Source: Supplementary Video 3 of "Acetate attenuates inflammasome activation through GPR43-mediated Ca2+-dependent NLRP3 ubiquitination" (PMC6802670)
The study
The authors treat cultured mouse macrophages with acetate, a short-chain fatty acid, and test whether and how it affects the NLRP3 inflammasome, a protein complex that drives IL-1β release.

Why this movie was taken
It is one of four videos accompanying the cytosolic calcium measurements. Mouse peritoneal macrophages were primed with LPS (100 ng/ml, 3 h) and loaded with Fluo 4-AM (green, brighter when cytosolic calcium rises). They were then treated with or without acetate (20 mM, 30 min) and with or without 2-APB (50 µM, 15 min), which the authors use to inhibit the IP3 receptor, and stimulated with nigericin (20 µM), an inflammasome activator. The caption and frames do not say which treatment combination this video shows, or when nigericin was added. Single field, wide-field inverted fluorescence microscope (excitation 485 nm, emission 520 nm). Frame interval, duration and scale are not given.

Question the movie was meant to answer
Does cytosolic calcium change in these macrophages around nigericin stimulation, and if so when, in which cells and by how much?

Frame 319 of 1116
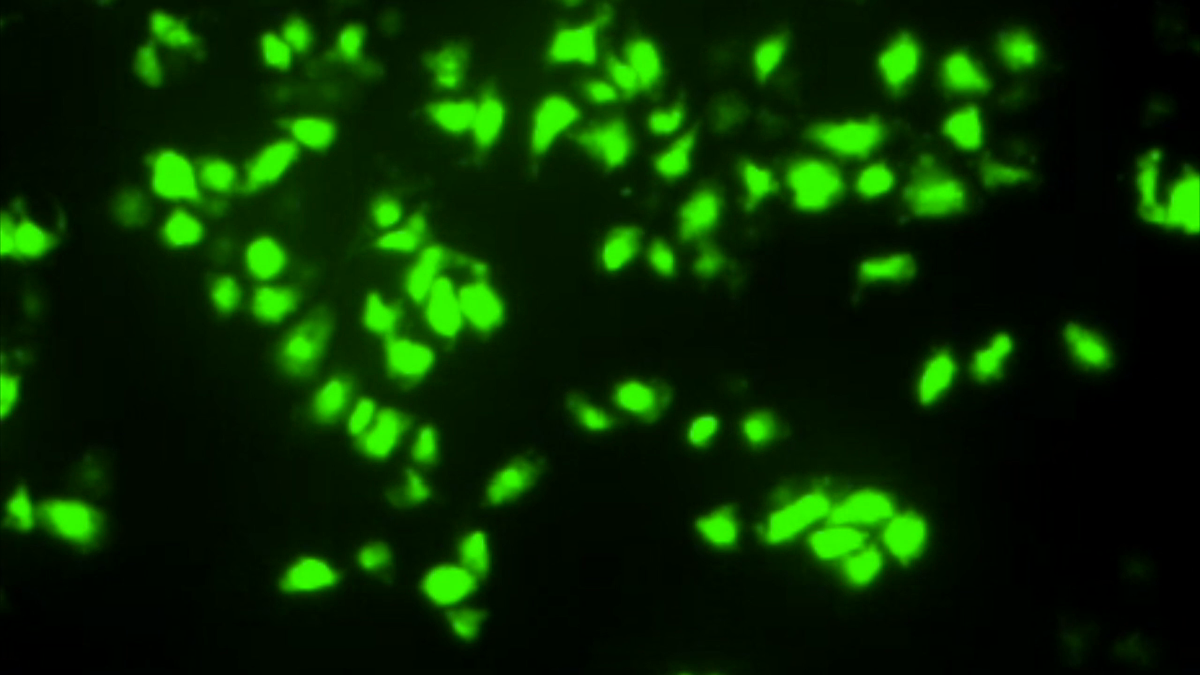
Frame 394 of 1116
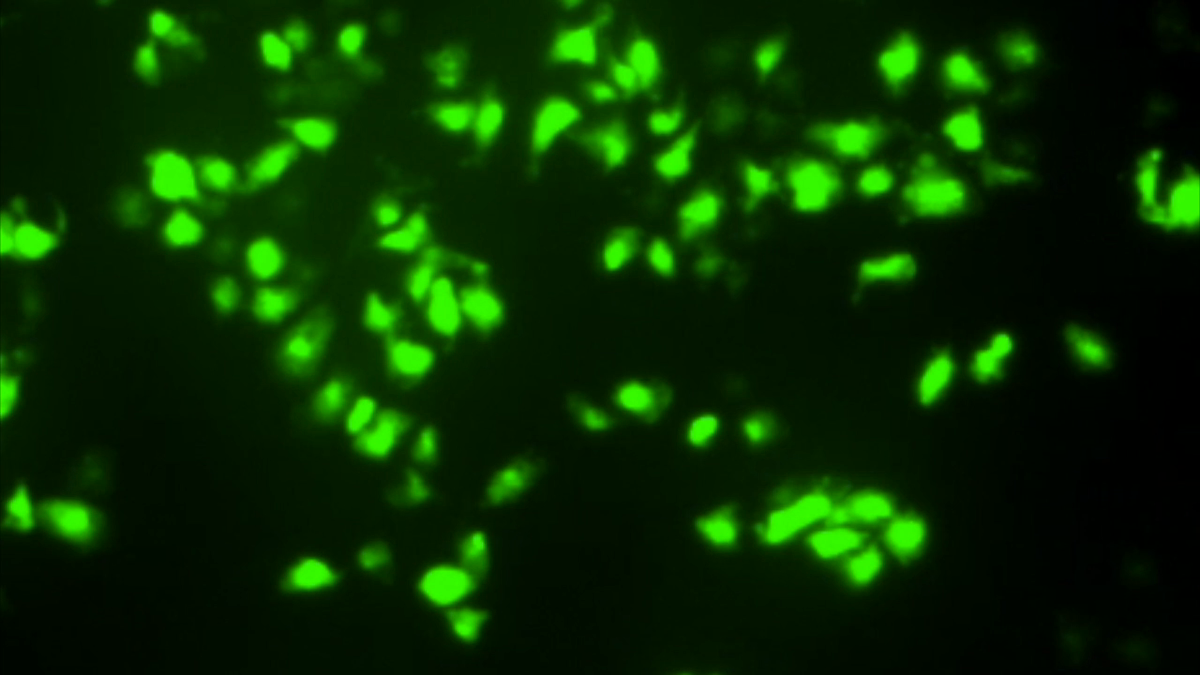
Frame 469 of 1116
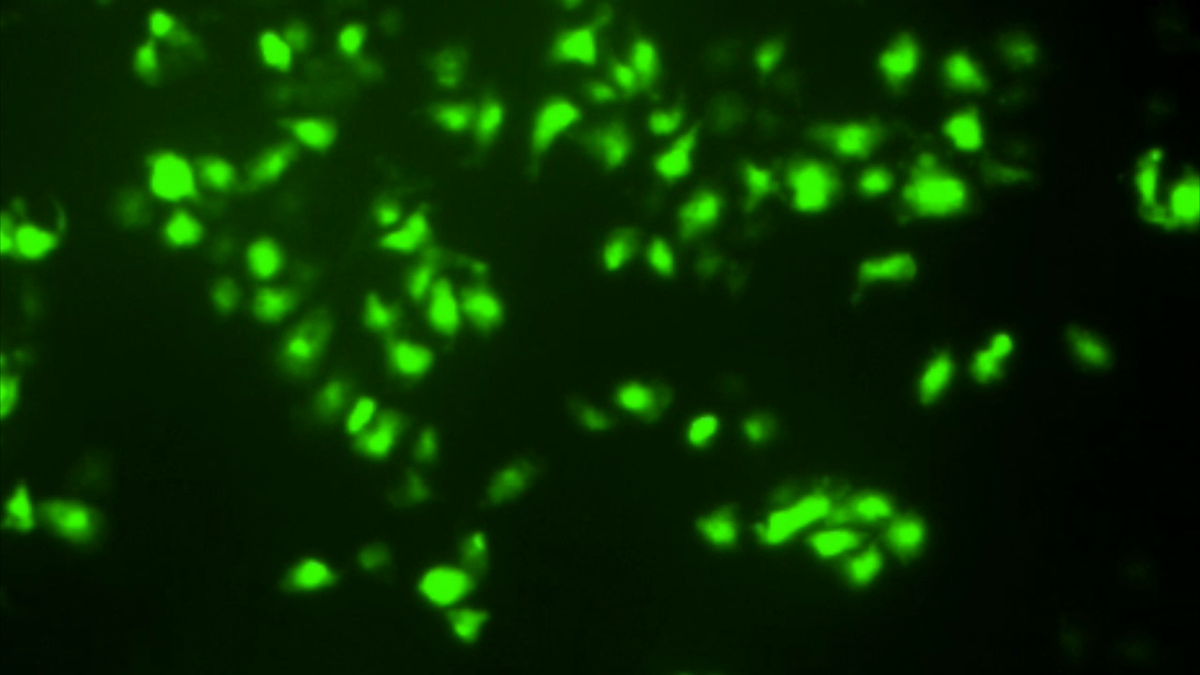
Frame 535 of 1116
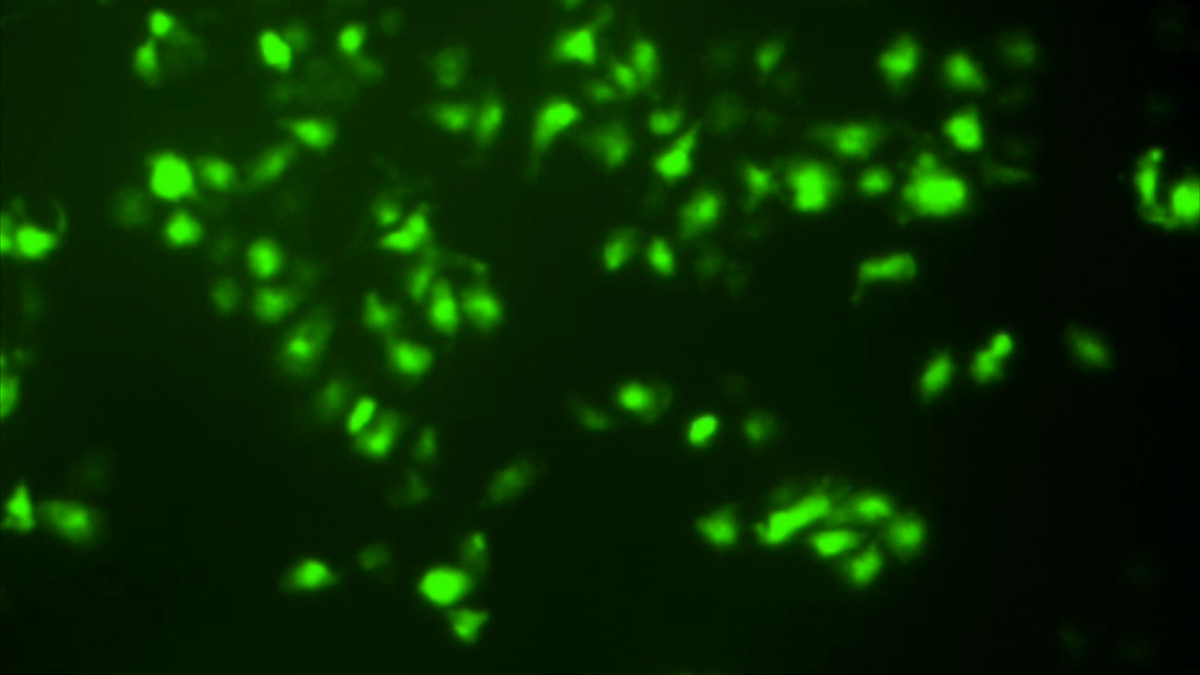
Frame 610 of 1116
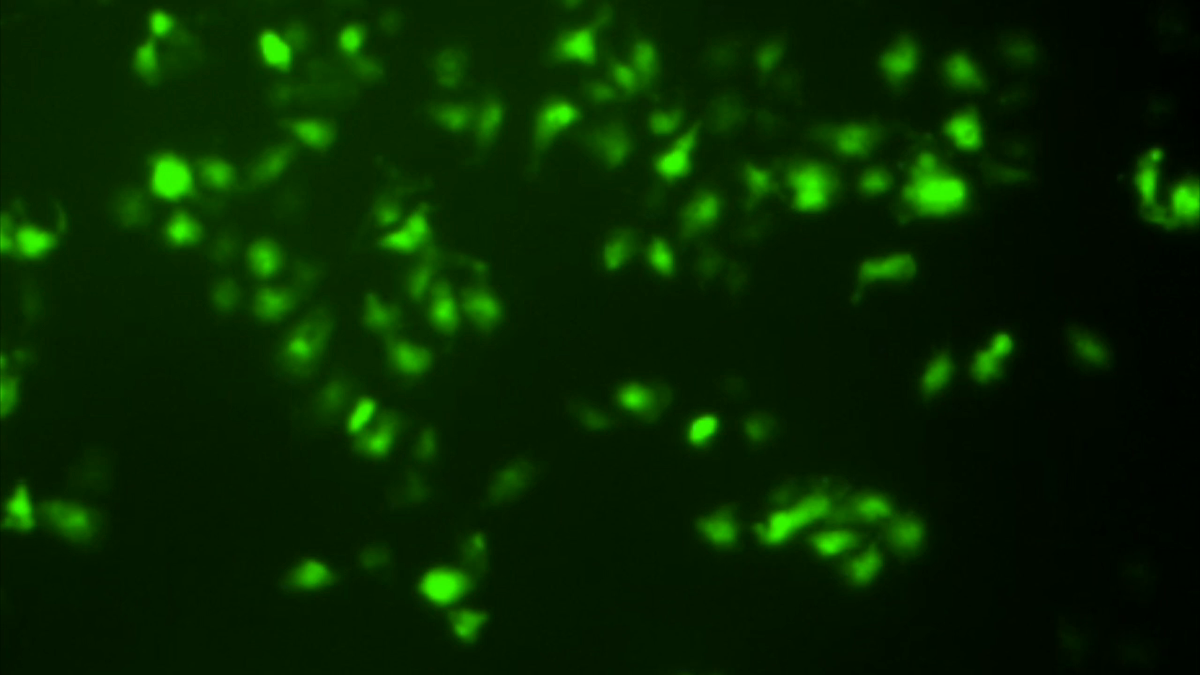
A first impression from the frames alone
The haze between cells is strongly one-sided and keeps that gradient for hundreds of frames. Seen: haze grows mainly on the left half, including the sparsely populated lower left, while the right margin stays almost black from about frame 378 to the end. Cells on the right were comparably bright at the start and also faded. The notes describe the haze level but not this gradient. Established: free small dye in still medium should spread out by diffusion and mixing. A lasting gradient therefore suggests uneven illumination or detection, black-level clipping in the encoded video, slow flow, or dye sources outside the field. This weakens the use of haze as simple evidence that dye left these particular cells.

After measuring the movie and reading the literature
Glow between dying cells: lopsided, cause unproven
In one movie, the fluid between dying macrophages begins to glow around the cells and then settles into a slowly changing left-to-right ramp that most cells do not share; uneven viewing of out-of-focus fluid is the likeliest cause, but a real dye gradient is not excluded.

What cannot be tested comes first: there is no flat-field, no image of uniform dye in this well, no medium exchange and no wider view. The pattern is measured; its cause is inferred.

After nigericin these macrophages brighten and fade: 86 of 93 end below half their peak. The fluid between them begins to glow, and the glow is one-sided. In cell-free pixels it falls from 32 at the left edge to 9 at the right near the end. This ramp occurs in 1 of 4 movies.

It was not there from the start. At frames 285-347 the glow surrounds cell clusters (r with cell density about 0.8). By frame 1101 it is almost purely horizontal (r -0.98; vertical r -0.01; density r 0.28).

If the whole field were unevenly lit, cells on the right should be dim too. Mostly they are not: 19 of 42 right-half cells reach the left-half median, and cell brightness tracks the haze with slope 0.18 +/- 0.14 instead of 1, while an imposed ramp was recovered. But only six cells lie in the rightmost sixth, 1 of 6 reaches that median, and the right-half slope is -0.81 +/- 0.44. Partial shading therefore stays possible. A large clipped black level does not explain it: 0 of 36 cells gave such an offset.

A second result counts against a purely optical account. The ramp is not frozen. From frame 713 to 1080 the top left falls from 37.7 to 33.7 while the right rises from 9.1 to 10.9. A fixed shading profile cannot do that alone; dye still spreading, or uneven bleaching, must contribute. The fitted lower right/left ratio levels near 0.42, not 1, which still favours a static part.

Videos 1 and 2 have central domes of haze that also follow cell density (r 0.75 and 0.94), so they do not separate optics from release. Video 4, where only 19 of 90 cells fade, stays almost haze-free despite bright cells; this favours loss from cells over glare.

My preferred account, at about 45%, is dye filling a deep layer of medium, shaded by a well wall, meniscus or off-centre light cone that spares focused cells. Black 96-well plates are stated; the wall is not seen. A real gradient is the main rival, at about 25%.

The paper plots only the rise and fall (Fig. 4f) and I found no mention of haze. Shading with changing background is known. The early halo supports leakage from these cells; late local haze should not be read as local leakage.

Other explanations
1. Real dye gradient, fed from beyond the left edge or carried by flow, slowly levelling: about 25%. For: top left is brightest; left falls while right rises and right/left climbs. Against: no vertical component late on (r(y) -0.01), and the lower right/left fit levels at 0.42, not 1, though the fit extrapolates. Time and length scales are unknown.
2. In-plane illumination/detection fall-off, partial, perhaps exaggerated by black clipping: about 20%. For: background clipped at 0 at the start; right-half cell slope -0.81 +/- 0.44 and 1 of 6 bright cells at the far right. Against: the haze falls about 2.1 log units per field width over that half (my calculation), steeper than the cells; whole-field slope is flat; in 36 cells the fitted hidden offset had median -0.1 and 10-90% range -8 to 9, 0 of 36 reaching the ~40 levels I calculate are needed for 0.7x shading. Five hand-picked cells had given -9 to 17. Display gamma is untested.
3. Full-strength shared shading alone: under 5%.
4. In-field cell release alone: about 5%. Good early; density r falls to 0.3 late. In Videos 1 and 2 it still fits late domes (r 0.75 and 0.94), so those domes do not by themselves show an optical cause.
5. Compression or drift as main cause: rejected.

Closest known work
Nearest: PMC5472168 (passages opened). BaSiC models a movie as flat-field times (foreground + spatially constant, changing background) plus dark-field. Same: uneven, time-varying background. Differs: here most cells do not share the background's profile and the profile itself shifts. Left as new: only this instance in this movie. PMC5682879 (passages opened): pyroptotic macrophages lose fluorescent proteins after permeabilisation; same fluorophore loss, different stimulus and dye, no haze profile in passages read. PMC5399176 (passages opened): Fluo-4 in LPS-primed macrophages with ATP, confocal; no extracellular haze in passages read. PMC10082838 (title and opening only): meniscus disturbs phase contrast in wells.

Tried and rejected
First source-model run gave no output, redone at quarter resolution. One profile for all videos: rejected, domes versus ramp. Shading shared at full strength by cells and haze: rejected. One-sided fading: not found. Large hidden black level: 0 of 36 cells. My earlier reading that the ramp is frozen after frame 800: withdrawn. Video 4 starting brightness falls to the right (log slope -0.74 +/- 0.18), so in-plane shading or uneven loading may exist there.

